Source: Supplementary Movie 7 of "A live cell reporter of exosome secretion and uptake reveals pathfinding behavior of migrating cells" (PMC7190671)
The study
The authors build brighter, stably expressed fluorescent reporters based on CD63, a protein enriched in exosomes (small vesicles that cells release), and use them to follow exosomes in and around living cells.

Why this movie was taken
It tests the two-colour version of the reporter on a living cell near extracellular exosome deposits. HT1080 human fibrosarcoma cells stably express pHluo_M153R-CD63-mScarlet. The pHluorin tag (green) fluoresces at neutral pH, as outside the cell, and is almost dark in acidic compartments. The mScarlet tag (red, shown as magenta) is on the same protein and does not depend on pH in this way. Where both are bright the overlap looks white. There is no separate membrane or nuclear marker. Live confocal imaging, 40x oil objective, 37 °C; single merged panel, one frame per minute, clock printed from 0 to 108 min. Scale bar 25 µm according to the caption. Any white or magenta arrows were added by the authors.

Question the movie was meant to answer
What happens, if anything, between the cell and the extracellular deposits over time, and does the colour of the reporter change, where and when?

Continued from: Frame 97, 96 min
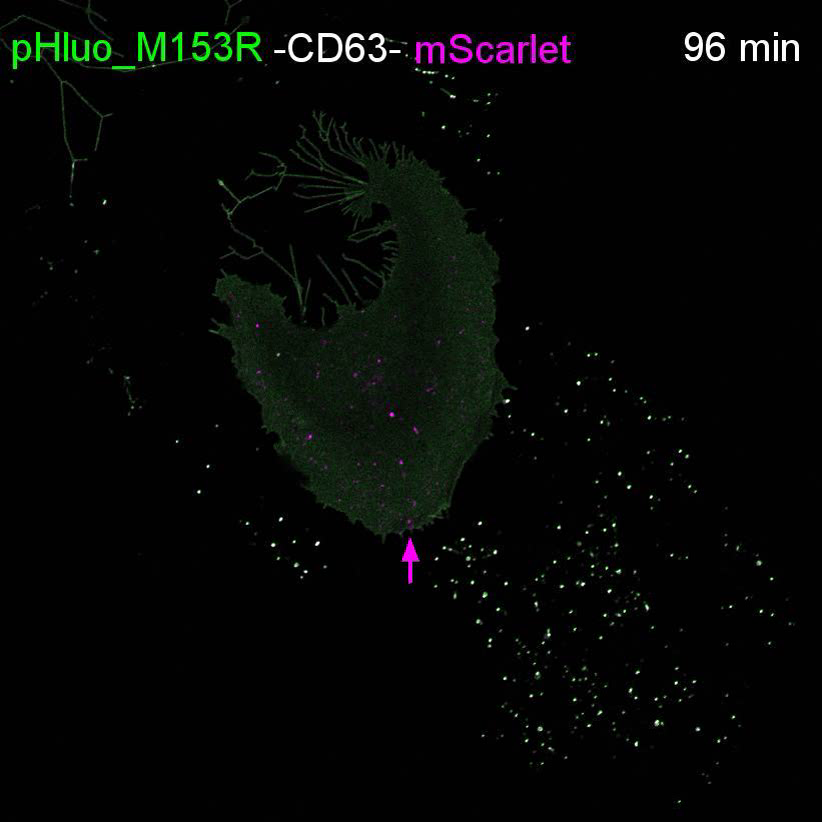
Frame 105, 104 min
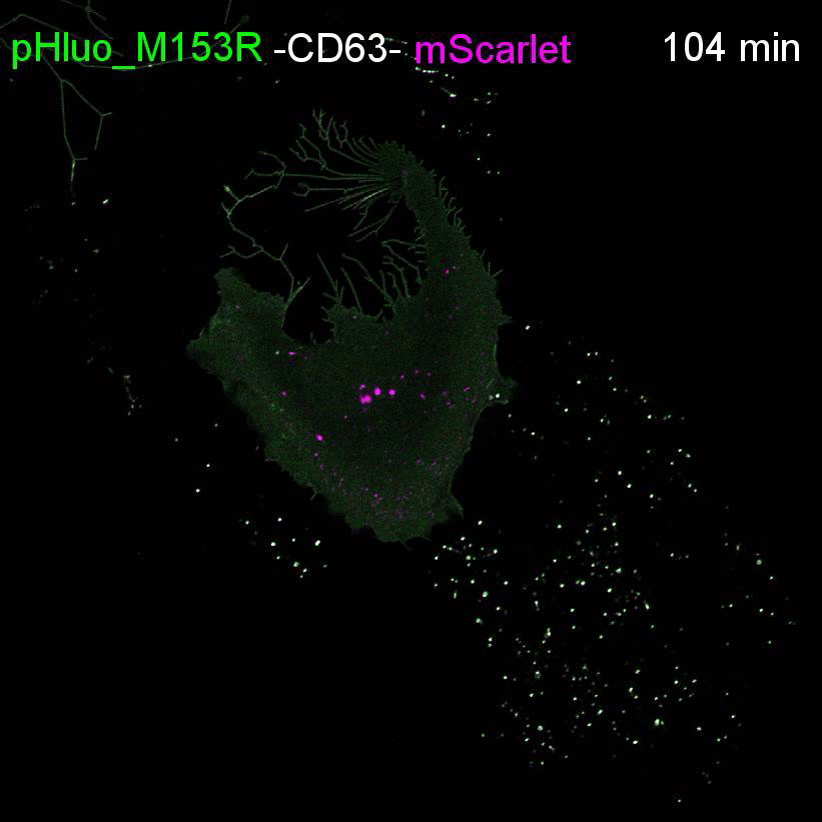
The cell is gathering its larger acidic CD63 endosomes near its centre, the usual direction of dynein-driven transport. Only scattered mScarlet puncta lie there at 96 min; large, bright ones appear from about 98 min, and by 103-104 min several sit close together. Fusion or convergence could enlarge them, though rising into focus would also brighten them. Two adjoin in one outline at 104 min, but a merger is not established. Many small mScarlet-rich vesicles remain near the lower tip, where the seventh deposit can no longer be singled out after 97 min.

The side protrusion meanwhile begins to pull its deposit apart from the substrate. It spreads around the deposit again by 98-100 min. At 101 min the elongated deposit separates into a fainter punctum, which moves inward first, and a brighter one, which follows from 102 min and is clearly displaced by 104 min. It was therefore at least two particles, held with different strength. Both tags persist, so this may be early capture, but acidification is not shown.

The concave margin keeps retracting and the upper arm narrows, while the opposite side lobe spreads outward, so the cell is redistributing its area. The fixed punctum stays unquenched despite an acidic endosome nearby at 104 min.

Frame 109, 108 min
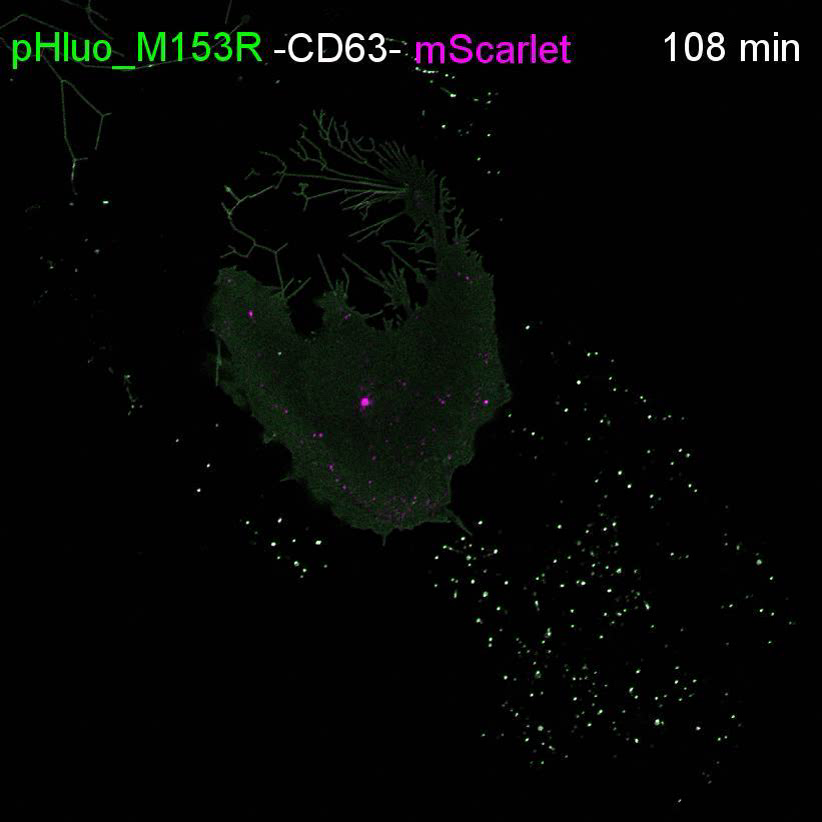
The cell completes the side-protrusion capture left open at 104 min. The brighter deposit keeps moving inward and keeps both tags through 106 min, but by 107 min has lost most of its pHluorin with mScarlet little changed, and at 108 min it is dominated by mScarlet. It remains near the margin, so acidification again follows displacement, takes about a minute and does not require long transport inward. Its fainter companion can no longer be followed separately.

Near the cell centre, two large acidic endosomes touch at 106 min, form one elongated body at 107 min and a single round, bright one at 108 min. Fusion is possible, but the round body carries only about two thirds of the elongated body's mScarlet, so one of the pair may simply have left focus or moved above the other.

The side lobe has retracted since 104 min, reversing its spreading and leaving a thin process along the margin. The fixed punctum within the outline and the deposits outside stay double-positive to the end, so the pHluorin loss is specific to captured deposits rather than general bleaching.

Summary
The fibrosarcoma cell gathers exosome deposits at its edge, draws them in and acidifies them. CD63 carries pHluorin on the exosome surface and mScarlet inside, so capture and acidification leave mScarlet alone. At 0 min the deposits shine with both tags, while scattered puncta in the cell show mostly mScarlet, as expected of acidic late endosomes or lysosomes. A filopodium reaches the first followed deposit at about 8 min, and its pHluorin is quenched at 18-19 min. Three more follow by 29-32 min, a fifth by 66, a sixth by 83, a seventh by 96 and an eighth by 107. Inward movement generally precedes quenching, which takes about one to two minutes. V-ATPase pumping or fusion with acidic endosomes could cause it. Some captured deposits then move inward, probably along microtubules. At least two unarrowed deposits at other margins are also displaced inward, but they fade before their pH can be read. Meanwhile the lower margin advances toward the deposits and, late on, the concave margin retracts, leaving CD63-bearing fibres. Large acidic endosomes gather centrally, without clear proof of fusion.

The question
The cell captures extracellular deposits, and the reporter changes from both tags to mostly mScarlet after they come inside its outline. The movie shows this clearly: compare the fifth deposit at 65 min, inside but double-positive, with its mainly mScarlet state at 66, and the seventh at 95 and 96 min. Persistent mScarlet argues against focus loss, and unquenched outside deposits argue against general bleaching. Neither contact nor being covered by the cell changes the signal.

The movie answers mechanism only partly. It shows neither membrane closure nor entry route, and identities become uncertain among other endosomes, where the arrows help. It also cannot show who released the deposits, or their eventual degradation.

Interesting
1. The same side deposit was touched near 29 min and released, covered and uncovered at 93-96 min, then captured at about 98-108 min, splitting into two particles at 101. Its original site is empty at 108. Capture may need sufficient adhesion or pulling force. I am fairly sure of the sequence, not the cause. Image actin and membrane while blocking integrins or Arp2/3.

2. One double-positive punctum within the outline stays fixed and unquenched throughout, while edge deposits are taken up. Two of those, the fifth and sixth, dimmed briefly in both tags as they left their sites, as if lifted from the focal plane. Uptake may be favoured at active margins, or the fixed deposit may be more firmly attached. The contrast is clear, but it rests on one punctum whose position beneath the cell is inferred. Test with TIRF or z-stacks, and brief acidification of the medium, if it can reach beneath the cell.

3. Small mScarlet-rich vesicles recur at the lower tip, already beside the waiting deposit at 44-49 min, and many lie there at 108. They might supply acid to new endosomes, be fragments of captured material, or be the cell's own multivesicular endosomes, which travel to the leading edge in the authors' companion movie of this reporter. Their presence is clear; each role is a guess. Label lysosomes separately, offer exosomes of a different colour, and inhibit V-ATPase or vesicle fusion.

